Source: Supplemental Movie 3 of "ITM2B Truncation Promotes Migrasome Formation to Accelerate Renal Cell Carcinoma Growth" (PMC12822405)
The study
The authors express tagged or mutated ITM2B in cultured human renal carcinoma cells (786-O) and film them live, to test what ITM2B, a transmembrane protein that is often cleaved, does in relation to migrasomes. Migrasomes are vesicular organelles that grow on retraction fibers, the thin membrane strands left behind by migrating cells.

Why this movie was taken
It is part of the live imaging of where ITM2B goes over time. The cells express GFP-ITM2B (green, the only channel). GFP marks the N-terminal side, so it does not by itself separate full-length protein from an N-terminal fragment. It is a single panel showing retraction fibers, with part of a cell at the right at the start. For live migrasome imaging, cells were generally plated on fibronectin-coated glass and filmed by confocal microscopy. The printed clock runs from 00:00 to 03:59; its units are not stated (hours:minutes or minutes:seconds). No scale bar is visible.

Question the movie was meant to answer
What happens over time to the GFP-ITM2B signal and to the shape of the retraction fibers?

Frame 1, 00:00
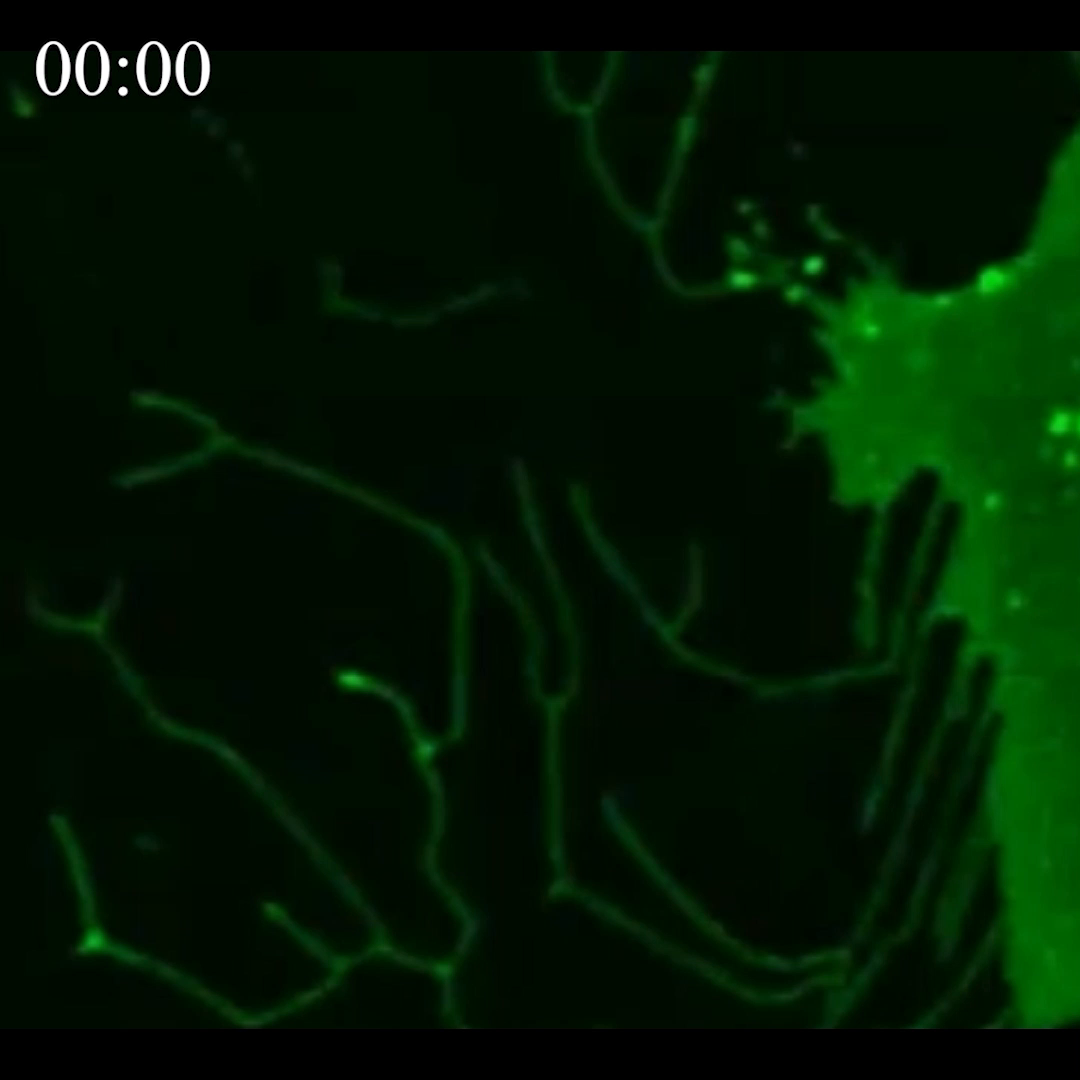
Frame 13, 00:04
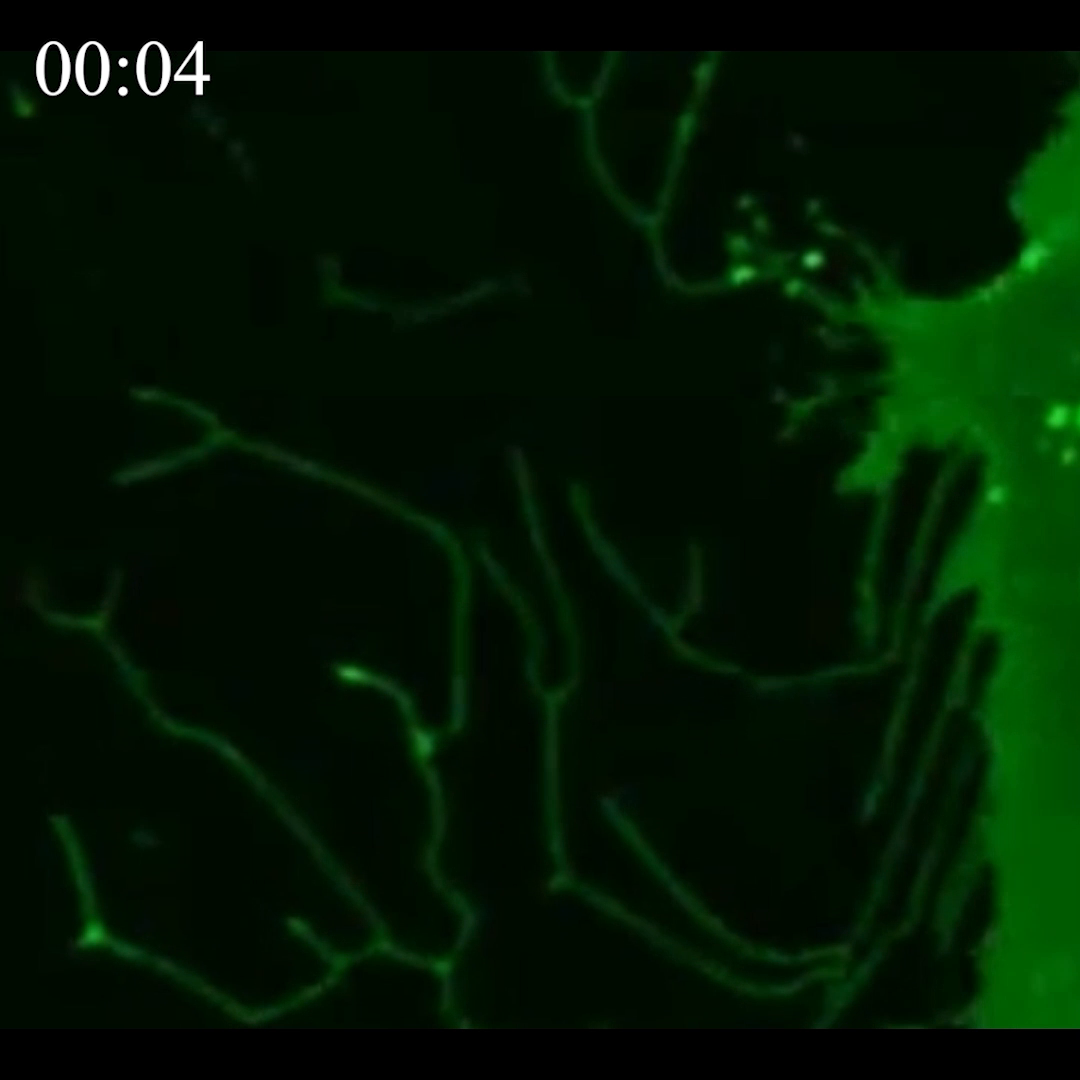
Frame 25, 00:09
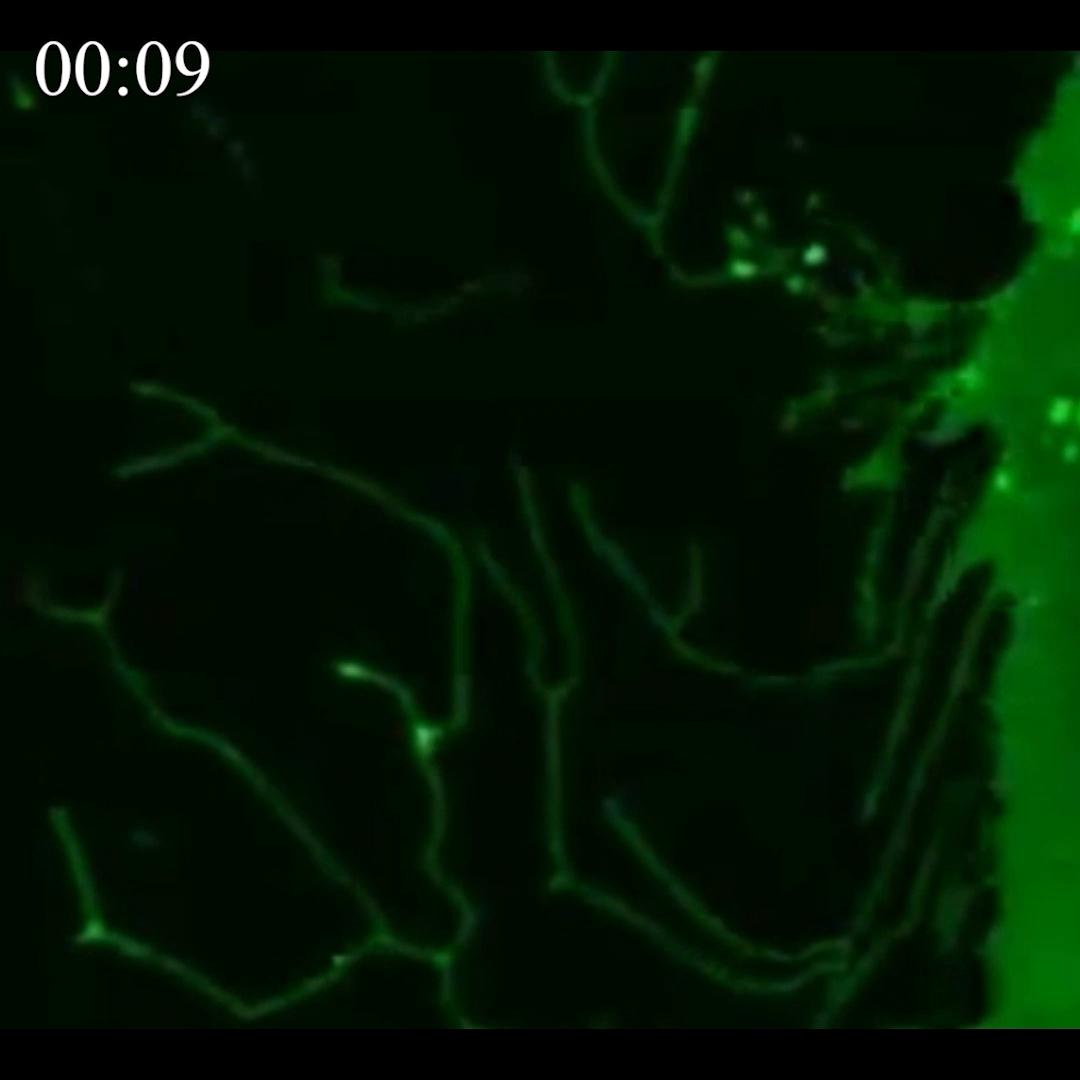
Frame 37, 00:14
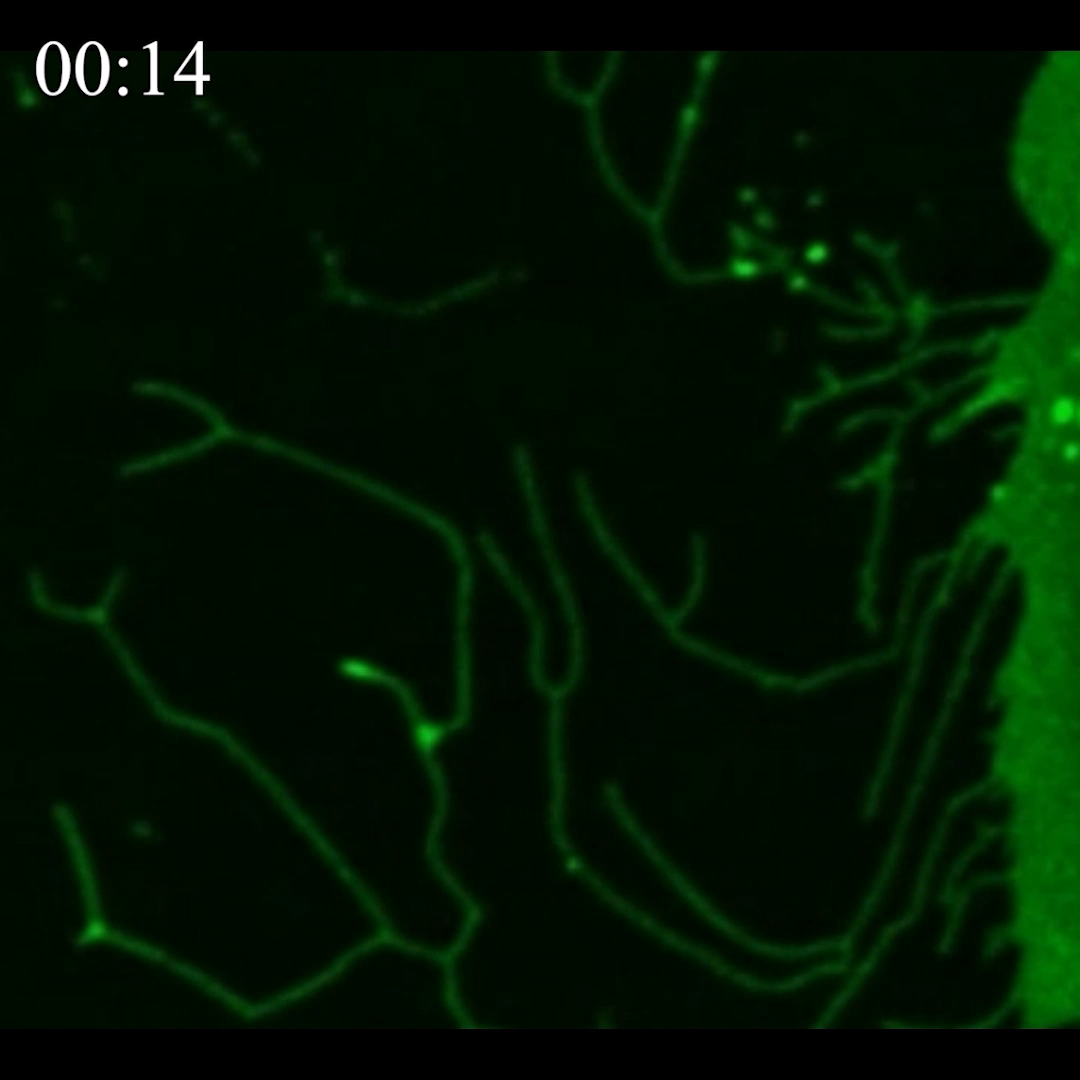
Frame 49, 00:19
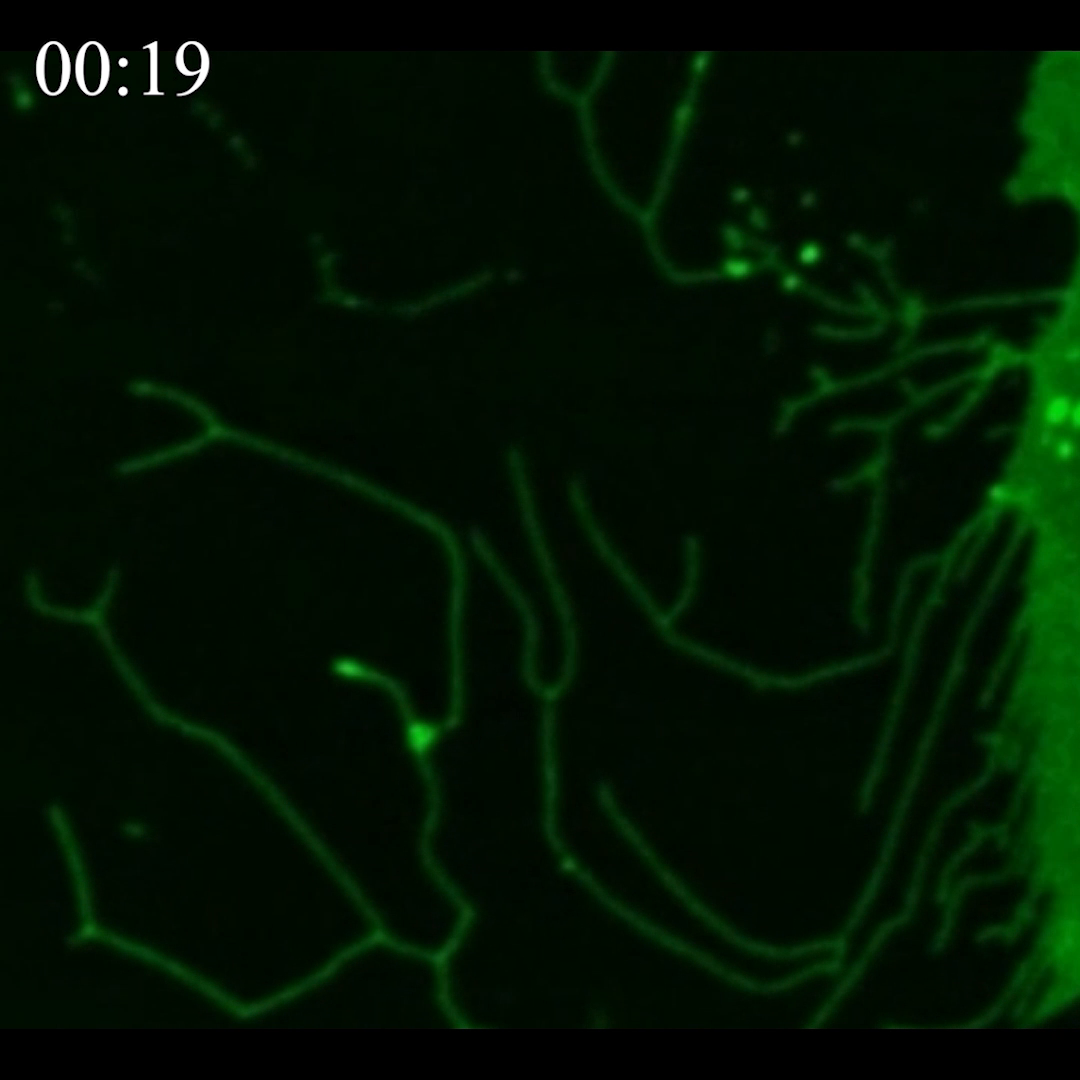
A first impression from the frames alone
A bright branch end becomes a persistent bright side lobe and does not mix into the body. The frames show a bright, thickened end on this side branch from the start. The branch shortens, its end reaches the body between about 01:14 and 01:38, and a bright knob then stays on the same side until 03:59. By the end it looks brighter than the main wall of the body, which has a rim and a dimmer center. A fluid membrane joined by a wide opening should mix and relax much faster than this on either clock reading. The lobe may therefore be the original branch end held by a narrow neck, a stiff tetraspanin-rich domain, packed folds, or a trapped vesicle. The notes moved between these readings and did not trace the lobe back to the bright end. The lobe tapers late, so slow absorption is also possible.

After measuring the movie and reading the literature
A bright fiber tip stays a separate lobe
In one example, the bright free end of a short membrane branch is drawn up against a swelling migrasome and stays as a bright lobe in a fixed place for over two hours without measurable loss of fluorescence, but whether its protein mixes with the rest of the migrasome was not tested.

What is missing comes first. This is one lobe on one body, seen in one channel. No bleaching, membrane marker or high-resolution image exists, so the claim that the lobe does not mix into the body is untested.

Migrasomes swell where retraction fibers branch. Here one body has a short side branch with a bright free end. That end can be followed into the later side lobe without a break. It stays still while the body approaches, steps inward at about 01:20-01:40, then holds its place. Fig. 3F labels the same field in minutes, so the clock is hours:minutes and the lobe lasts over two hours.

The end is unusual from the start: its peak is about 159, against 33-55 at eight of eight ordinary fiber ends. In one of one Y-shaped neighbour, ordinary arms shorten without leaving a bright lobe.

The lobe shows no measurable loss. Its signal is about 51 thousand units before contact and 46-55 thousand after; a 10% dip at frames 350-399 recovers, as does protrusion. Control positions around the body read up to 8.5 thousand, so small changes are unreliable. After contact 10-24% of lobe pixels are near the display ceiling; extrapolating from unclipped pixels gives no decline, although body light contributes.

Brightness does not prove separation. Much of the growing contrast comes from the body dimming as it enlarges, and a thick stub within the optical section could outshine a migrasome wall at equal protein density. Equal densities would hide fast exchange. The peak also rises at contact.

I favour an anchored, ITM2B-rich branch end retained as a stub. Its vesicle content and anchoring are inferred. A freely moving internal vesicle is less likely: the lobe's angle varies by only 2.4 degrees SD, whereas rim spots in Movie 8 shift. No repeat was found in five movies, but only Movies 6 and 8 show single bodies closely, and neither contains a comparable bright tip.

The source paper prints the lobe in Fig. 3F but marks the body; Figs 2, 4, S3 and S4 do not show or plot this lobe. The nearest published result is ordinary: many migrasomes keep a short fiber segment, and their membrane is described as limiting exchange. Vesicle clusters may also be left on fibers. What remains new is one traced packet that kept its signal while the body beside it grew about fourfold, a modest qualification to the authors' suggestion that arriving vesicles feed swelling. Bleaching the lobe alone would decide it.

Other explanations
1. Geometry and focus alone, about 30%: a thick stub with the same ITM2B density as the body. FOR: rim and centre dim as the body enlarges while the lobe is clipped and flat; a small tube inside the optical section stacks more membrane per pixel than one wall of a 2-micrometre sphere. At equal density, even fast exchange would leave the signal unchanged. AGAINST: before contact the tip is 3-5 times other fiber ends, so it is thicker, folded or enriched; geometry alone does not explain why the stub does not round up.

2. A stiff domain or narrow neck that blocks mixing, about 10% as the main cause. FOR: retention for over 2 h; the literature describes the tetraspanin-rich migrasome membrane as an exchange barrier. AGAINST: no exchange measurement, no TSPAN4 channel, no neck resolved.

3. A vesicle moving freely inside the body, about 5%. AGAINST: the lobe protrudes about 20 px at 203 +/- 2.4 degrees. In Movie 8 the brightest rim position jumps a median of 50 degrees between samples, though several spots may alternate.

4. Slow absorption, under 5%. FOR: protrusion and signal dip at frames 350-399. AGAINST: both recover.

5. Drift, interpolation or compression artefact, very unlikely: the lobe is continuous and printed in Fig. 3F. Clipping does limit the signal claim.

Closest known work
Nearest: PMC12408842 (opened), review: many migrasomes keep a short retraction-fiber segment and look like tadpoles, contain intraluminal vesicles, and their stiff tetraspanin-rich membrane is said to limit exchange. Same: retained stub, limited exchange. Left as new: one traced case in which an already bright ITM2B tip becomes the stub.
PMC11291916 (opened): carriers enter migrasomes and fuse; vesicle clusters are sometimes left on fibers. Different: here a bright packet persists; its vesicle nature is untested.
PMC11900186 (opened): fibers anchored at tips; bulges prefer junctions, some with one very short ray. Different: osmotic bulging over minutes, no bright retained tip in the passages read.
PMC9950420 (opened): puncta move along fibers and coalesce into swellings before TSPAN4. Different: merging, not persistence.
PMC12822405 (source, opened): same protein and same body; lobe unmentioned in the passages read.

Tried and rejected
First tracking script failed for memory, rewritten in a check. The first 12 tracked frames were excluded because the body was not yet the largest object. The whole-sector residual was dropped because, while the branch shortens, it mixes branch and body signal. Brightness alone as proof of enrichment was rejected (clipping, geometry). Slow absorption and a moving internal vesicle were tested and disfavoured. Hidden loss under clipping was tested by extrapolation: no decline found. Movie 8 was tested as a repeat and judged different. My earlier 'fivefold' body growth was corrected to about 4.3-fold.

Results against my reading: +8% and -10% changes in lobe signal; control disks up to 8.5k near fiber exits; 10-24% clipped pixels after contact; peak rise at contact; elongated tip; no repeat.

